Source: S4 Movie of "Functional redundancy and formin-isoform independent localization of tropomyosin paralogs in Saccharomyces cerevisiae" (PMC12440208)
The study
The authors tag the Saccharomyces cerevisiae tropomyosins Tpm1 and Tpm2, proteins that bind along actin filaments, with a green fluorescent protein and film them in living cells. They ask where each one localizes and what it does for the actin cytoskeleton.

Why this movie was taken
It follows Tpm2 during mating; a companion movie does the same for Tpm1. A haploid MATa cell expressing mNeonGreen-AS-Tpm2 was mixed with wild-type MATα cells that carry no fluorescent tag. The MATa cell is otherwise wild type according to the main text; the movie caption does not say so. AS is a two-amino-acid insert used to make up for the missing N-terminal acetylation; the label "mNG-amTpm2" appears to be this same construct. Panels: left, mNG-Tpm2 (green); middle, brightfield; right, merge. Other cells are also in the field. One frame every 2 min, printed clock 0 to 34 min. Scale bar 3 µm according to the caption.

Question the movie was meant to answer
Where is tagged Tpm2 in the cell during mating, and does its distribution change over time?

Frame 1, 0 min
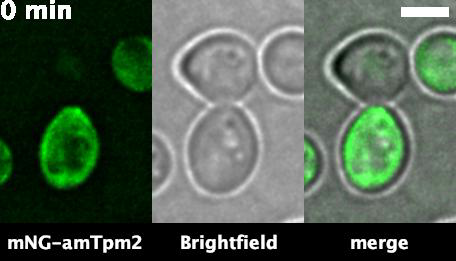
Two haploid yeast cells of opposite mating type are paired and touching but have not visibly fused. In mating yeast generally, each cell senses its partner's pheromone and directs Cdc42 and the formin Bni1 to the facing cortex. Bni1 assembles actin cables there, and tropomyosin binds along and stabilizes them. Myosin V carries secretory vesicles along these tracks, delivering membrane and wall-remodelling enzymes until the walls between the partners are cleared and the membranes fuse. Tpm1 is the more abundant tropomyosin, and the movie asks where the minor one, Tpm2, goes.

The MATa cell carries abundant mNG-Tpm2 and tapers toward its partner, consistent with polarized growth. Tpm2 fills the cytoplasm and leaves darker areas, probably vacuoles or other organelles. It is strong in the tapered tip, but also along the sides and at the opposite end, so there is no distinct focus at the contact yet. Much of it may be unbound or on structures too fine to resolve.

The partner shows only a faint haze, probably autofluorescence, so the cytoplasms have not detectably mixed. Its own pointed end faces away from this contact, perhaps left from an earlier attempt at polarization. Neighbouring cells with dimmer signal probably also express the construct.

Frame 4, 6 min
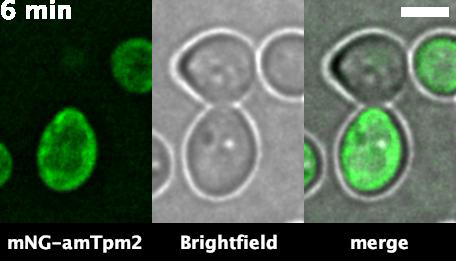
The pair is still at the pre-fusion stage. The MATa cell keeps its tapered end pressed against the partner, and Tpm2 stops sharply at the contact. The partner's faint haze has not risen, so no detectable cytoplasm has crossed. A fusion pore would be expected to let soluble Tpm2 through within a frame or two, so the wall and membranes there are probably still intact.

Tpm2 has not gathered into a lasting focus at the contact. It remains in the tip, along the sides and at the far end, with small bright patches that shift from frame to frame. If formin-built cables are already converging on the contact, the Tpm2 on them is probably too little to stand out from the cytoplasmic pool.

The cell interior is active, though: granules and the Tpm2-poor regions rearrange within minutes. The larger central one could be the vacuole or the nucleus, which these images cannot separate.

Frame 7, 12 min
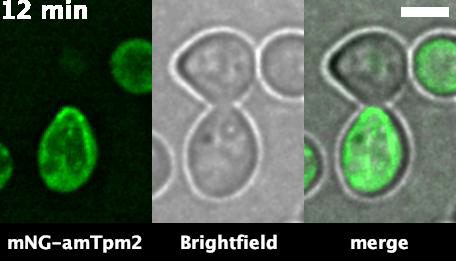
The MATa cell is now polarizing its Tpm2 toward the partner. From 8 min onward the tapered end narrows and Tpm2 stays enriched at its tip. By 10 to 12 min a bright band also runs from the tip back along one flank. This is what formin-nucleated cables anchored at the contact should look like once tropomyosin coats them, and such cables would deliver vesicles for local growth and wall removal. Part of the band could instead be cytoplasm squeezed between the cortex and the enlarged Tpm2-poor areas inside, and much Tpm2 remains at the far end, so the polarization is partial.

The cells have still not detectably fused. Tpm2 stops at the contact, and the partner keeps only its faint central haze. In brightfield the boundary between the cells has become less distinct, which may mean the wall there is thinning, although a small focus change could do the same.

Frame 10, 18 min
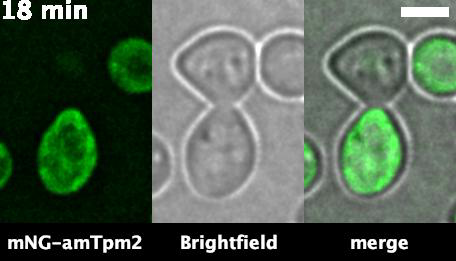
The pair remains unfused, and the MATa cell loses its Tpm2 polarization for a few minutes before partly regaining it. At 14 and 16 min the tip is hardly brighter than the cell as a whole and the far end is brighter than the tip, while the strongest cortical patches sit along the flanks. The long flank band has broken into shorter patches. By 18 min the tip is enriched again, to about 1.3 times the cell mean. In other mating yeast, polarity sites can disassemble and move erratically before they settle on a partner (PMC10569529), so the cables may briefly have lost their anchor at the contact. Yeast cables also extend at up to about 1 µm per second (PMC4480850), so frames 2 min apart could simply catch different cables. Cables leaving the focal plane is a third possibility: a small focus change is visible at 16 min, although the tip had already dimmed at 14 min.

By 18 min a rounded Tpm2-poor region lies just behind the tip, rimmed by Tpm2. It could be the nucleus, which microtubules draw toward the mating tip in other work, or a vacuole.

The partner's haze has not risen, so no detectable Tpm2 has crossed. The boundary stays indistinct in brightfield, which is compatible with wall remodelling but does not show an open pore.

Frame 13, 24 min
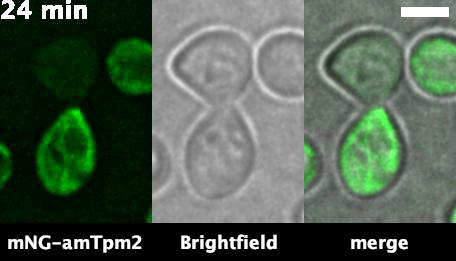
The two cells have almost certainly just fused. Between 22 and 24 min, Tpm2 signal appears throughout the partner, from the contact to its far point, where before there was only patchy central haze. The neighbouring expressing cell does not brighten to match, so a general rise in exposure is unlikely. A slight focus shift is visible in brightfield, but would not readily explain uniform filling. Soluble Tpm2 is probably diffusing through a new pore. The partner is still much dimmer than the MATa cell, so mixing has only begun, perhaps limited by a narrow pore or by Tpm2 held on filaments.

Just before this, at 22 min, Tpm2 formed a bright cap at the MATa tip, and it remains there as a narrower point at 24 min. This fits cables converging where vesicles deliver wall-digesting enzymes, although crowded cytoplasm could contribute. Behind the tip, Tpm2 now outlines two rounded poor regions, probably nucleus and vacuole, in unknown order.

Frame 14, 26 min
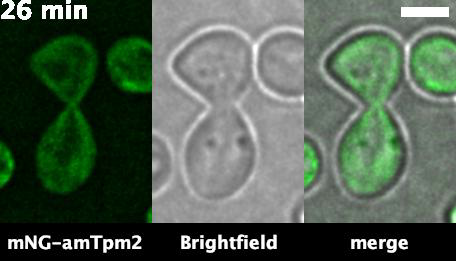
The partners are now clearly fused, and their cytoplasms have mixed. Tpm2 runs unbroken through the neck. The partner has brightened to nearly match the MATa cell, which has dimmed to a little over half its level before fusion, as expected when one cell's protein is shared between two of similar size. The neighbouring cell keeps its signal, so this is mainly redistribution of existing protein rather than bleaching or new synthesis. It confirms the fusion inferred at 24 min, when the pore had probably only just opened. Such rapid equalization means most Tpm2 is soluble or exchanges quickly on and off filaments, making stable retention on actin an unlikely limit.

The bright point at the MATa tip is gone. Even relative to its own dimmed cell, the tip has fallen from about 1.4 times the mean to roughly the mean, which simple proportional dilution would not do. The cables focused there have probably been dismantled or have lost Tpm2, although binding that weakens steeply as the free pool drops, or one of the tip's earlier kinds of fluctuation, could look the same. Tpm2 now follows both flanks into the neck from each side, which could be cortical cables or cytoplasm squeezed around organelles. The MATa cell's Tpm2-poor area is now elongated toward the neck, possibly a nucleus approaching for karyogamy, but equally a vacuole.

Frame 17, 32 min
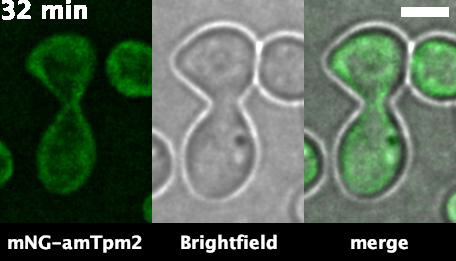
The zygote now behaves as one cell, with Tpm2 shared almost evenly between its halves. The levels have stayed close since 26 min, with the partner half now about a tenth brighter, so the main exchange was over within a few minutes of fusion. The Tpm2-filled bridge broadens from about 0.8 µm at 26 min to about 1.1 µm by 30 min and then stops changing. The outer wall contour of the neck hardly changes, so this is probably the pore widening as remaining wall at its edge is cleared, although a small focus change or shifting organelles could contribute.

Tpm2 runs through the neck as a slanting strand at 28 min, forms a small bright patch at one edge of it at 30 min, and lies mainly along the other side by 32 min. This could be actin cables linking the halves, or cytoplasm channelled past organelles. None of these lasts, so no stable focus re-forms at the former contact, in keeping with the end of fusion-directed polarity.

In the partner half, Tpm2 is richer in the old pointed end from 28 to 32 min, by about a fifth to a quarter over that half's mean, with a short streak along its flank at 32 min. Tagged protein may be joining the partner's own filaments, but the large Tpm2-poor area beside it could simply crowd cytoplasm there. Poor areas persist in both halves, so nuclear fusion cannot be judged, and no bud has appeared.

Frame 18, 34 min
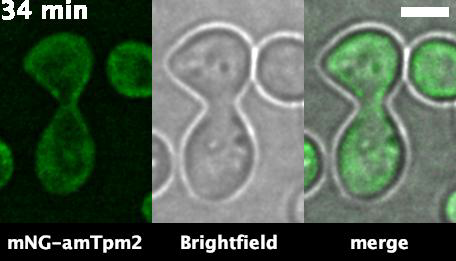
The young zygote holds steady over these two minutes. Its two halves keep similar Tpm2 levels, as expected once the soluble pool has equalized through the open neck. Tpm2 still favours one side of the neck and also forms a short patch on the opposite flank, just inside the partner half. These could be cables along the cortex or cytoplasm displaced around an organelle. The enrichment in the partner's old pointed end weakens and its flank streak fades, so neither looks like a stable structure. Granules are rearranged in both halves, though a small focus change may have revealed some of them. No bud or strong new Tpm2 focus has appeared.

Across the movie, Tpm2 does change its distribution. Before fusion it is largely cytoplasmic and cortical but is repeatedly enriched at the MATa tip: at 8 to 12 min, hardly at all at 14 to 16 min, again from 18 min, and most strongly at 22 min, just before transfer to the partner is seen. After fusion that enrichment is lost and Tpm2 spreads through the zygote. The recurrent tip enrichment fits a role on fusion-directed cables, but without an actin marker or a cytoplasmic control the movie cannot prove it.

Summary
Budding yeast mate by polarizing actin cables toward a partner. In other work, formin-built cables and tropomyosin Tpm1 are needed for normal fusion (PMC3718343), because myosin V uses the cables to deliver the vesicles that remodel the wall. Here the MATa cell, already tapered against its partner at 0 min, kept Tpm2 throughout its cytoplasm, with shifting cortical patches and Tpm2-poor areas that are probably nucleus and vacuole. Tpm2 was enriched at the tip, about 1.4 to 1.5 times the cell mean, at 8 to 12 min, with a flank band reaching it. It fell nearly to the mean at 14 to 16 min, returned from 18 min and peaked as a cap at 22 min. At 24 min faint Tpm2 filled the partner while the MATa cell dimmed, so a pore had almost certainly just opened. By 26 min Tpm2 ran through the neck, the MATa cell had dropped to a little over half its pre-fusion level, the partner nearly matched it, and the tip focus was gone. The Tpm2-filled bridge broadened until about 30 min. Through 34 min Tpm2 stayed nearly even between the halves, and no bud appeared.

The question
The movie answers this partly. Tagged Tpm2 is mainly cytoplasmic, with variable enrichment at the cortex and tip, and its distribution clearly changes. It concentrates at the contact tip on and off before fusion, most strongly at 22 min, then loses that focus and spreads through both cells (26 to 34 min). The spread is the firmest result, because the neighbouring cell keeps its signal. In the companion movie, Tpm1 holds a bright tip focus more steadily until about the time of fusion, so Tpm2 looks less persistently focused, but that compares one pair with one pair. In the authors' movie of budding cells, tagged Tpm2 does mark cable-like strands, so the tag can probably report cables. Without an actin marker or a cytoplasmic control, this movie cannot show that Tpm2 at the tip is filament-bound or needed for fusion. The tag could also alter the balance between bound and free protein.

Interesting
1. Tpm2 nearly equalizes between the partners within 2 to 4 min. Most is probably soluble or exchanges quickly with filaments; I am fairly confident. Photobleaching recovery, with free mNeonGreen as a comparison and latrunculin to remove actin, would test this.

2. The tip focus disappears between 24 and 26 min, as mixing completes, and the tip falls relative to its own cell as well as in absolute signal. Proportional dilution would not do that, so fusion may trigger dismantling of the polarized cables; confidence is moderate to low, because the tip also dimmed at 14 to 16 min without fusion. Imaging every few seconds with Bni1 or another actin-cable marker and a cytoplasmic dye would show whether the focus falls faster than dilution predicts. Tagging both partners would remove most of the dilution.

3. The partner's point faces away from the contact and persists after fusion. It may have polarized elsewhere first and then redirected, as polarity sites do in other mating yeast (PMC10569529); confidence is low, because that history precedes the movie. Filming from mixing with a Cdc42 activity reporter in MATα would test it, and could show whether old polarity sites recruit shared Tpm2, as the brief enrichment there at 28 to 32 min hints.

